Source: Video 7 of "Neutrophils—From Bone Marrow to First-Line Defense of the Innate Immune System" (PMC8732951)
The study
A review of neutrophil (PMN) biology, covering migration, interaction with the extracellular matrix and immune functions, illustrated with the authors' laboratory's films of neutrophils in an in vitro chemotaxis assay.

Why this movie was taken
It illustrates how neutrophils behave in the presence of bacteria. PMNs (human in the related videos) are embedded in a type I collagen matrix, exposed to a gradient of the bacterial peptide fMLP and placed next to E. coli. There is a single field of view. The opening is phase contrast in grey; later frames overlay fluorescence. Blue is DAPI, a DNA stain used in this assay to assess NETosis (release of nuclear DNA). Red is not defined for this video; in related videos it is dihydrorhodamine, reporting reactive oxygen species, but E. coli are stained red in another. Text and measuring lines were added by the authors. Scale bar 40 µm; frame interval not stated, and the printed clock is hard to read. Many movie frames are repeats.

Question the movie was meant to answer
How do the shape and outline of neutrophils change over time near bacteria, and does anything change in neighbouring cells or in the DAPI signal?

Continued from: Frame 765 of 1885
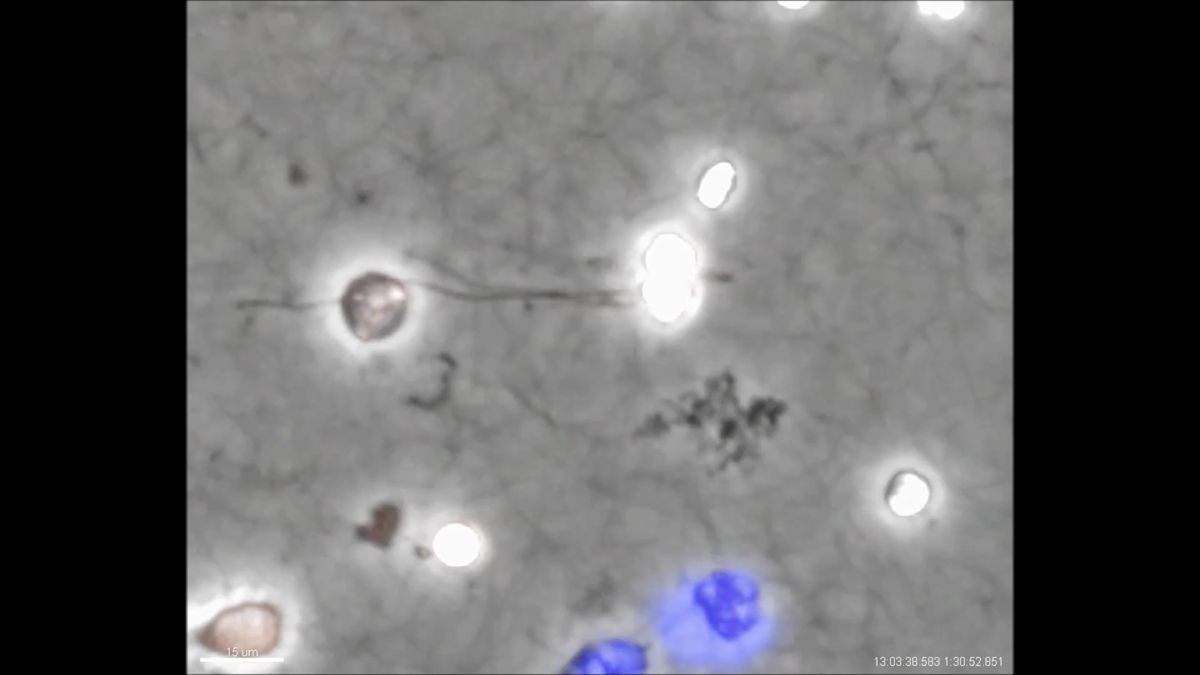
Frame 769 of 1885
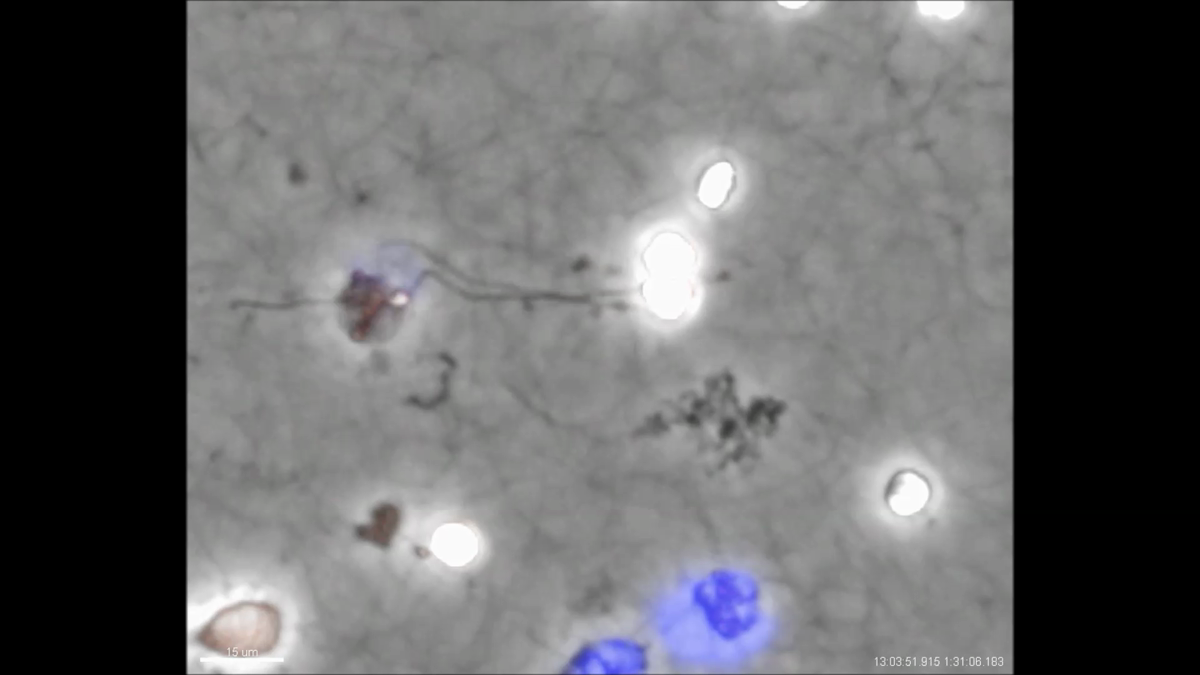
The round neutrophil, granular and still haloed in the last fresh picture, has ruptured, somewhere within about 40 seconds by the clock. Its halo collapses, the red label is left in a clumped, branching remnant, and faint DAPI appears mainly in a pale cap about 9 µm wide bulging from the side where the strands meet the cell. The dye has now reached DNA, some of it apparently beyond the old cell outline. This is the best evidence so far for chromatin spilling out, as in lytic NETosis, where chromatin decondenses before the membrane fails. The earlier granular change would fit that, but a DNA-containing bleb could look the same. It also makes chromatin more likely in the pale caps of other remnants.

The two strands that already diverged beside the cell now bend around the cap, one curving over its rim, so the expanding material probably pushed them aside, although the strands also move by themselves. They show little DAPI away from the cell, still favouring tethers or fibres over NETs. The pair and the lower-left neutrophil stay intact, and the older DAPI signals hold.

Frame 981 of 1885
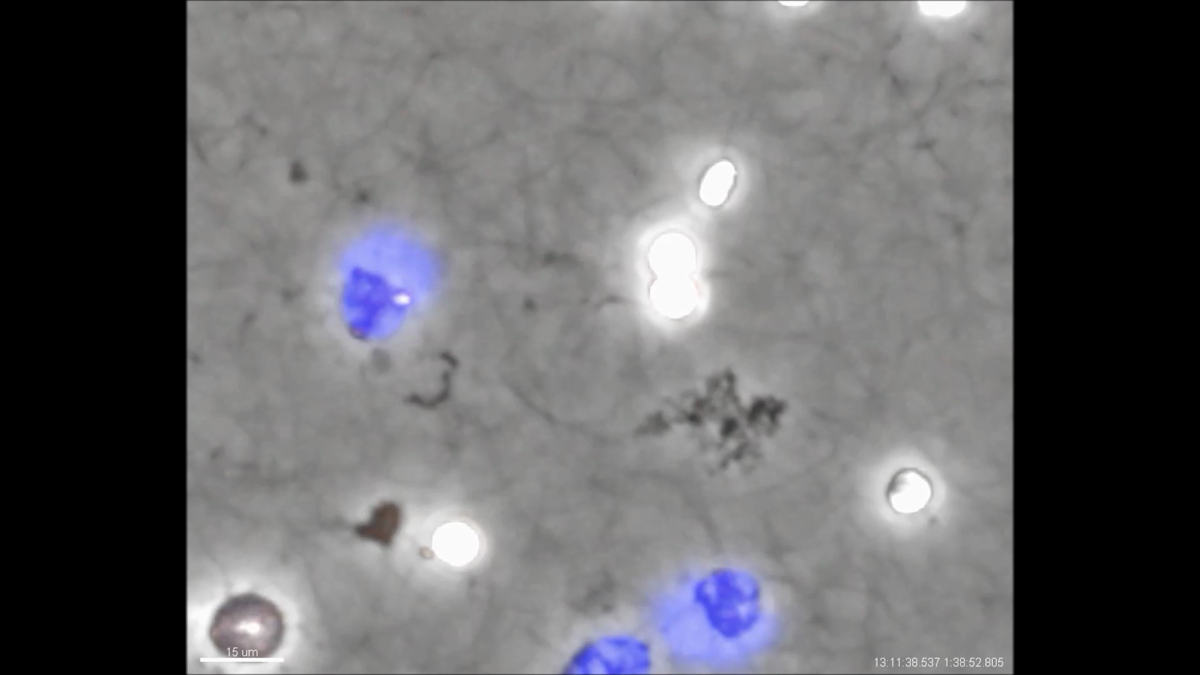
The ruptured neutrophil's DNA becomes fully accessible over these nearly 8 minutes by the clock. DAPI brightens and spreads first in the bulging cap, which nears its final level within about 1.5 minutes; the cell body lags, reaching some 80% by 4 minutes and levelling off only at about 6. The cap probably holds loosened, easily stained chromatin, while denser DNA stains later. The cloud, about 20 µm across, then stays put without throwing out threads. It matches the older DAPI cloud, which makes out-of-focus light a less likely explanation there and fits chromatin swelling locally, as in early or confined NETosis, though other lytic death remains possible.

The strands first reach farther past this cell, so they were still extending, and they shift and whip around the cap. They then fade over several minutes, the far side before the stretch near the pair, until only short stubs and specks remain beside the pair. They never gain DAPI, which argues further against NETs; retraction, breakage and loss of focus remain possible.

The lower-left neutrophil rounds up, then darkens around a bright centre as its red label dulls. Its halo holds and no clear DAPI appears, so it may be entering the pre-rupture state seen in the first cell.

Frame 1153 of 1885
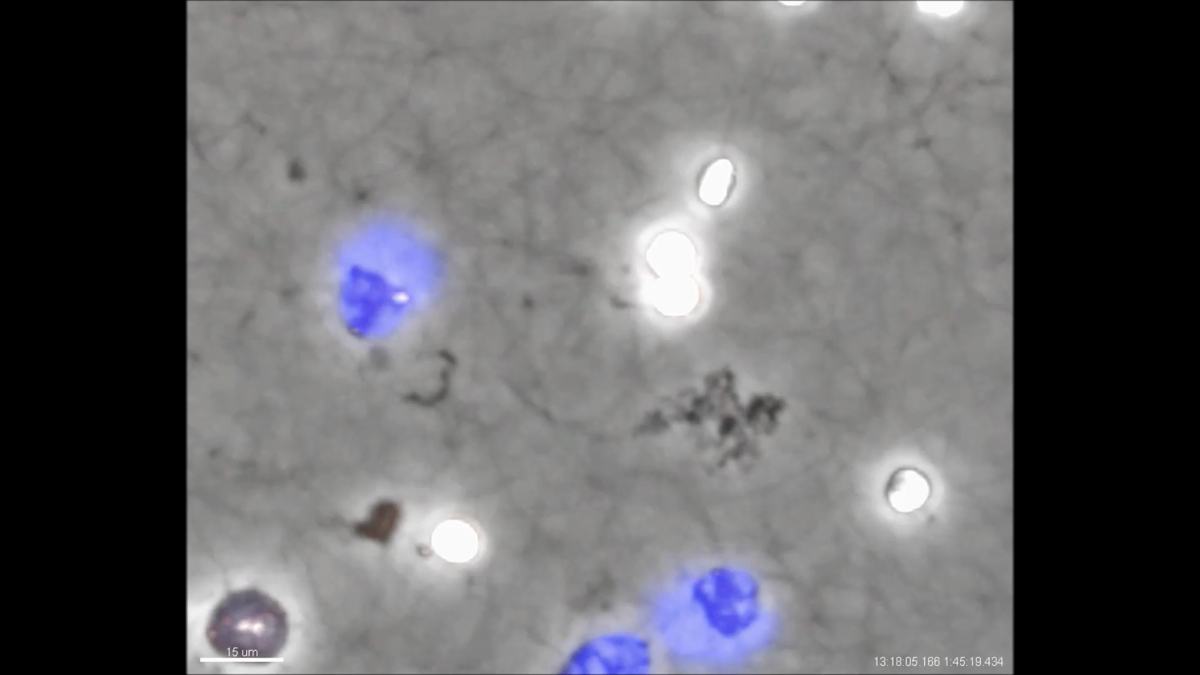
The lower-left neutrophil moves closer to rupture over these six and a half minutes by the clock. It swells slightly, from roughly 13 to 15 µm across, its bright centre splits in two, and its body takes on a weak, gradual DAPI tint while the halo holds. This probably means that the membrane is letting small molecules through before it fails outright; water entry would explain the swelling, and loosening chromatin could make DNA easier to stain. The tint is faint, although it rises by more than fading red label alone would produce; out-of-focus signal could contribute.

The ruptured neutrophils keep their DAPI-bright cores and paler clouds at nearly the same extent. Their DNA has stayed local for minutes after lysis, so swollen, collagen-confined chromatin fits better than NETs spreading through the gel.

Beside the bright pair, a short dark stub stays attached and changes shape, while nearby dark pieces shift and fade. They are probably strand remnants moving through focus, with passing bacteria as an alternative.

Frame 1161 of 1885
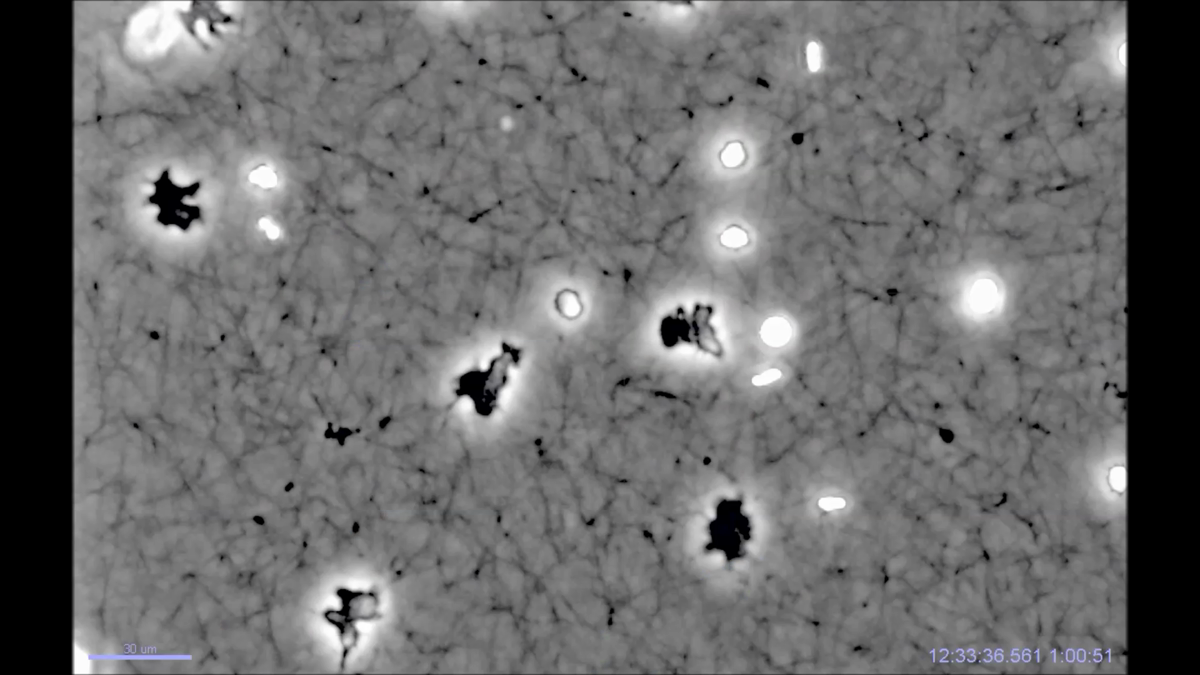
The movie cuts back about 44 minutes by the clock, close to the time of its opening, so no neutrophil has reversed its death. The layout is that of the opening, enlarged and with stronger contrast: the tailed cell, the ragged cell to its upper right, the ragged cell with the bright round neighbour and the isolated bright round cell keep the same arrangement. The aggregate and hooked fibre simply lie beyond the upper edge. A few cells at the left, including the far-left ragged one, were outside the opening view.

These neutrophils are at the early, irregular stage. Several are ragged, about 15–25 µm long, with short projections into the fibres, and one near the lower edge has a thin tail. Their strong contrast and halos suggest mostly intact, actin-shaped cells. None clearly resembles a granular, halo-poor remnant, although the cell at the upper-left corner joins a bright lobe that could be a bleb or a neighbour.

Smooth round bodies lie beside bright rods about 8 by 4 µm. Those rods are too large for E. coli but fit erythrocytes on edge, strengthening the tipped-disc reading. The specks could be bacteria. No DAPI signal is visible in any cell.

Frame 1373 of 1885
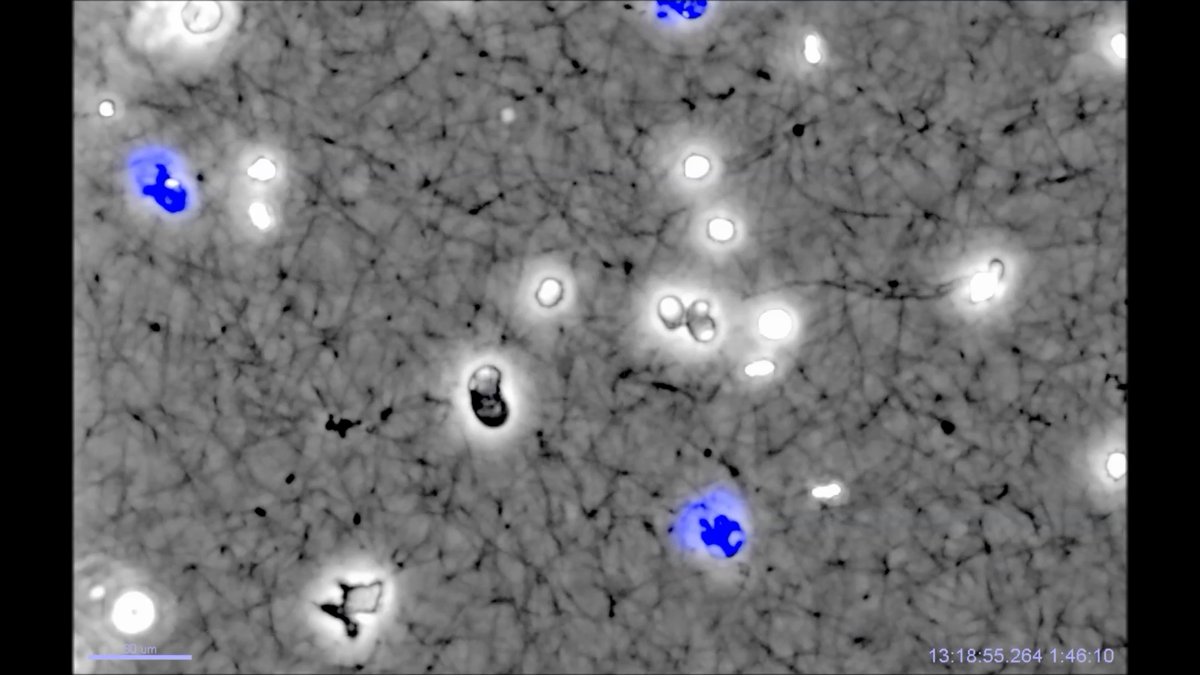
The death sequence of the opening now plays with DAPI, over about 45 minutes by the clock. The ragged cell at the lower right is smooth and round within 5 minutes, then darkens at its rim; the far-left cell rounds 7–9 minutes later but fails first. Both lose their halo and gain DAPI in the same 78-second step, at about 17 and 18 minutes. Since rounding precedes the DAPI signal, cortical actin is probably lost before the membrane opens. A third DAPI-positive cell appears at the top edge by 23 minutes. In the first two, the stained area grows for about 8 minutes into clumped cores inside pale clouds up to about 22 µm across that then hold for about 20 minutes, fitting locally swollen chromatin rather than spreading NETs.

The middle-left cell rounds late and now darkens at one pole, while the lobed cell has resolved into two smooth lobes; neither shows DAPI. The tailed cell keeps reshaping.

A bright round body at the right sends out DAPI-negative strands. They bud at about 12 minutes, lengthen by roughly 9 µm per minute, reach about 114 µm at 26 minutes, and then thin and shorten. That length resembles neutrophil cytonemes, which can reach 100 µm toward bacteria (PMC3736131); flow-drawn tethers remain an alternative. Shorter strands also appear beside the bright body next to the lobed cell.

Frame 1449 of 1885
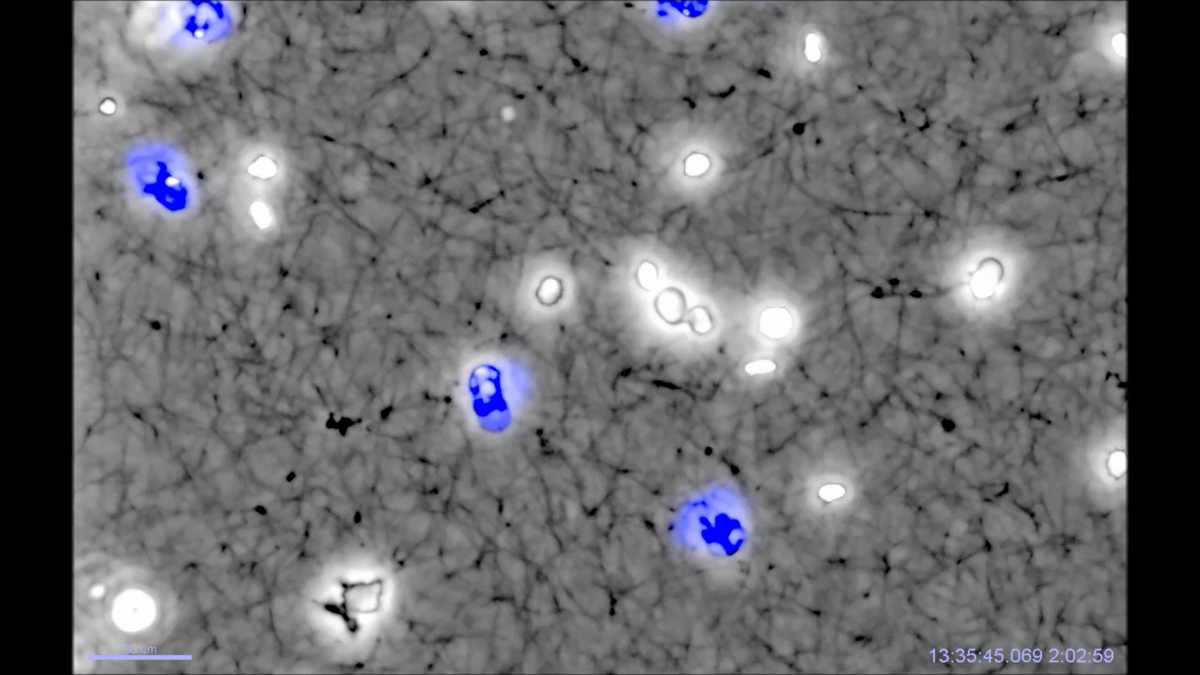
Two more neutrophils open their membranes over these nearly 17 minutes by the clock. The middle-left cell fails first: within 2.6 minutes its dark pole becomes a pale cap and its halo shrinks, while DAPI appears in the cell body and a faint cloud on one flank. The body brightens by about 5 minutes and the cap by about 8, then all hold. Here the cap stains last, unlike in the earlier cell, so a pale cap is not necessarily spilled chromatin; it may be a bleb that DNA enters later. The upper-left cell turns dark and granular by 5 minutes and gains clear DAPI by 8. Neither cloud throws out threads, again fitting confined chromatin.

The tailed neutrophil barely changes, so its reshaping has stalled without rupture. The DAPI-negative strands shorten to a few specks, by retraction or breakage. Between 8 and 12 minutes, a round body apparently shifts to the lobed pair as a rod rounds, fitting passive drift and a tipping erythrocyte.

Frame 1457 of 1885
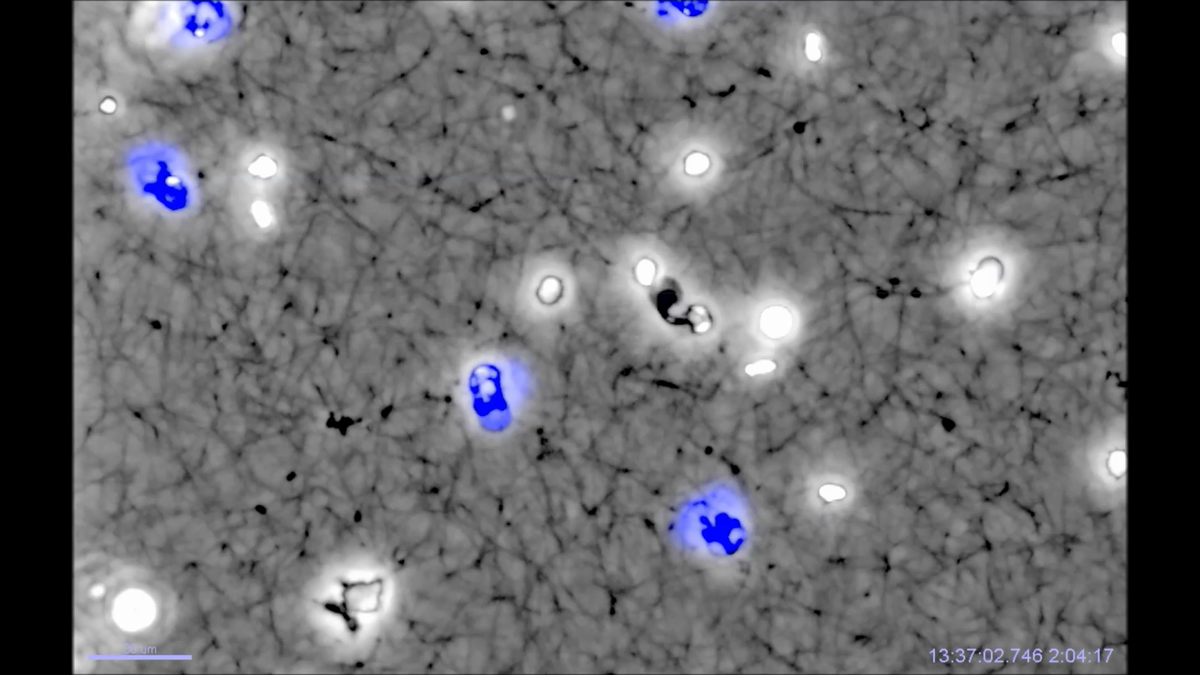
The lobed neutrophil in the middle breaks down within these 78 seconds, and both of its lobes change together. The larger one becomes a dark, crescent-like mass under a small pale cap, a dark neck reaches the smaller lobe, and that lobe turns granular with bright pockets. A shared failure suggests one cell with continuous cytoplasm, perhaps a body and a large bleb, rather than two cells in contact. Soluble cytoplasm has probably escaped, leaving denser contents behind. No DAPI is visible yet, so the optical collapse comes before detectable DNA staining, and NET release cannot be claimed.

The small body at its upper-left edge, the round cell to its right and the tailed neutrophil stay intact, and older DAPI clouds hold. This is the lobed-pair death of the opening sequence, at the same clock time, so it is not an independent repeat.

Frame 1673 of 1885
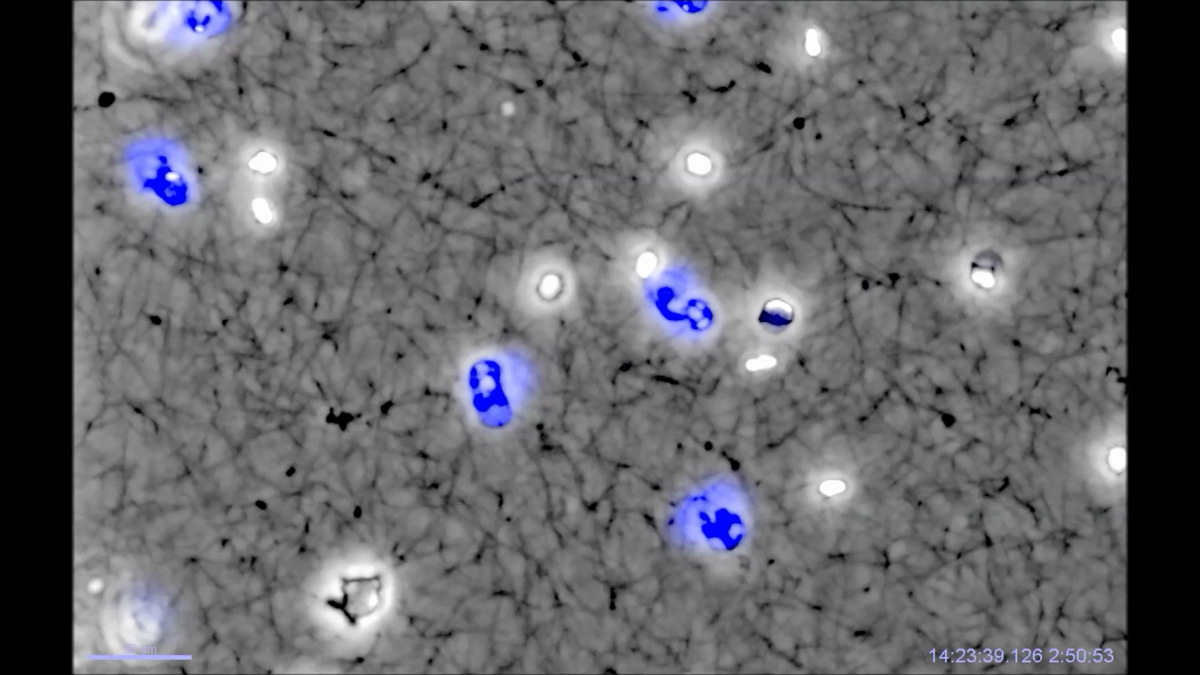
Membrane failure continues cell by cell over these 47 minutes by the clock, but DNA exposure now differs between cells. The lobed neutrophil shows strong DAPI within the next 78 seconds, and its stained area is nearly full by 8 minutes, so its optical collapse preceded DNA staining only briefly.

The swollen cell to its right collapses between about 27 and 30 minutes and stains faintly in a dark band that is still brightening 17 minutes later. As it fails, a very faint haze in the DAPI channel appears beside it, spreads to nearly 50 µm across and about 45 µm away within two minutes, and fades over the next few. A weaker haze appears on the same side of the strand-forming cell after that cell loses its halo at about 35 minutes, leaving a pale cap without clear DAPI. The earlier ruptures show no such haze. These two cells therefore probably lose dilute contents, perhaps DNA fragments or another fluorescent material, that drift through the gel, instead of keeping a swollen chromatin cloud. Compact, poorly stained DNA or non-NET necrosis would also fit, so halo collapse alone does not prove chromatin release. The lower-left round cell fails last, with weak DAPI.

The tailed neutrophil persists and older clouds stay local. The order of these deaths is that of the opening.

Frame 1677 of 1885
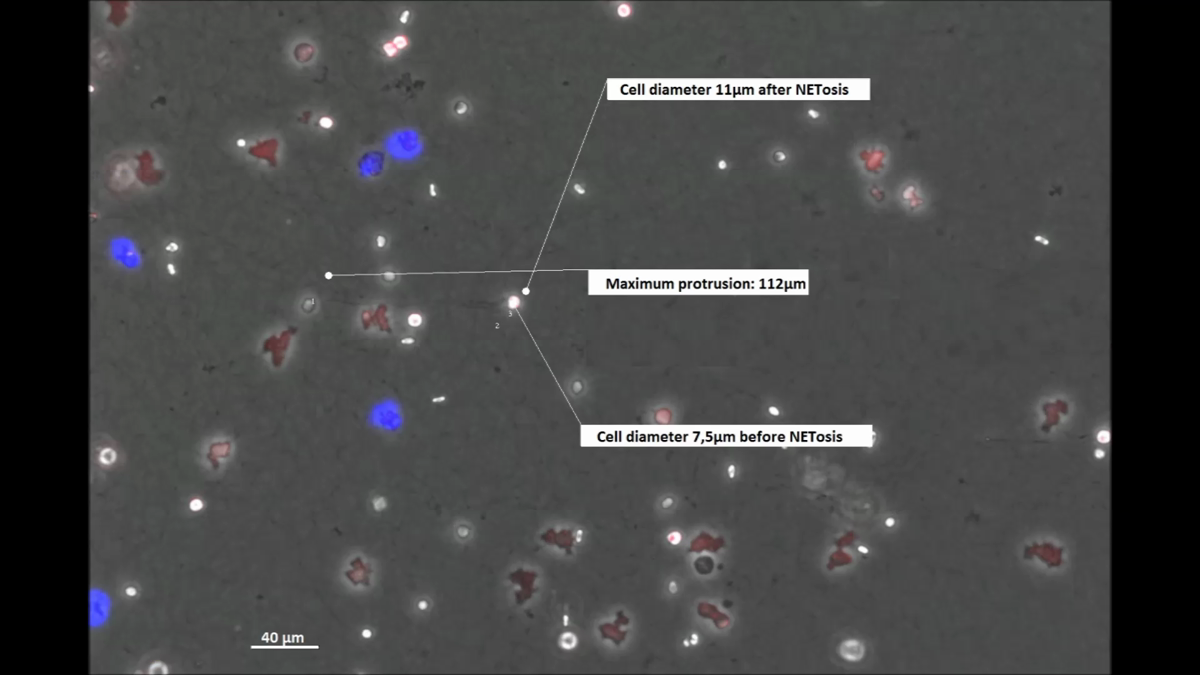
The movie cuts back to an earlier stage in a wider part of the gel, so no neutrophil has recovered. The far-left, top and lower-middle DAPI-positive cells match those in the enlarged view. The cells that later became the middle-left and lobed remnants are still ragged, red-labelled and DAPI-negative, and the tailed cell is also DAPI-negative. That combination places the picture between about 1 h 24 min and 1 h 32 min on the clock, when the strands were long. DAPI-positive cells show little red here, so the red product probably escapes or is masked after rupture, as expected if it is a soluble oxidant reporter. All five lie in the left third of the field, which may reflect uneven stimulation or chance.

The authors' labels single out the strand-forming cell: a 112 µm protrusion and growth from 7.5 to 11 µm after NETosis. If the cell is roughly spherical, that is about a threefold gain in volume, consistent with swelling or chromatin decondensation. Red shows only at its rim, so its identity is less certain than that of the ragged cells, and its later remnant lacked clear DAPI; these images do not establish NETosis over other lytic death.

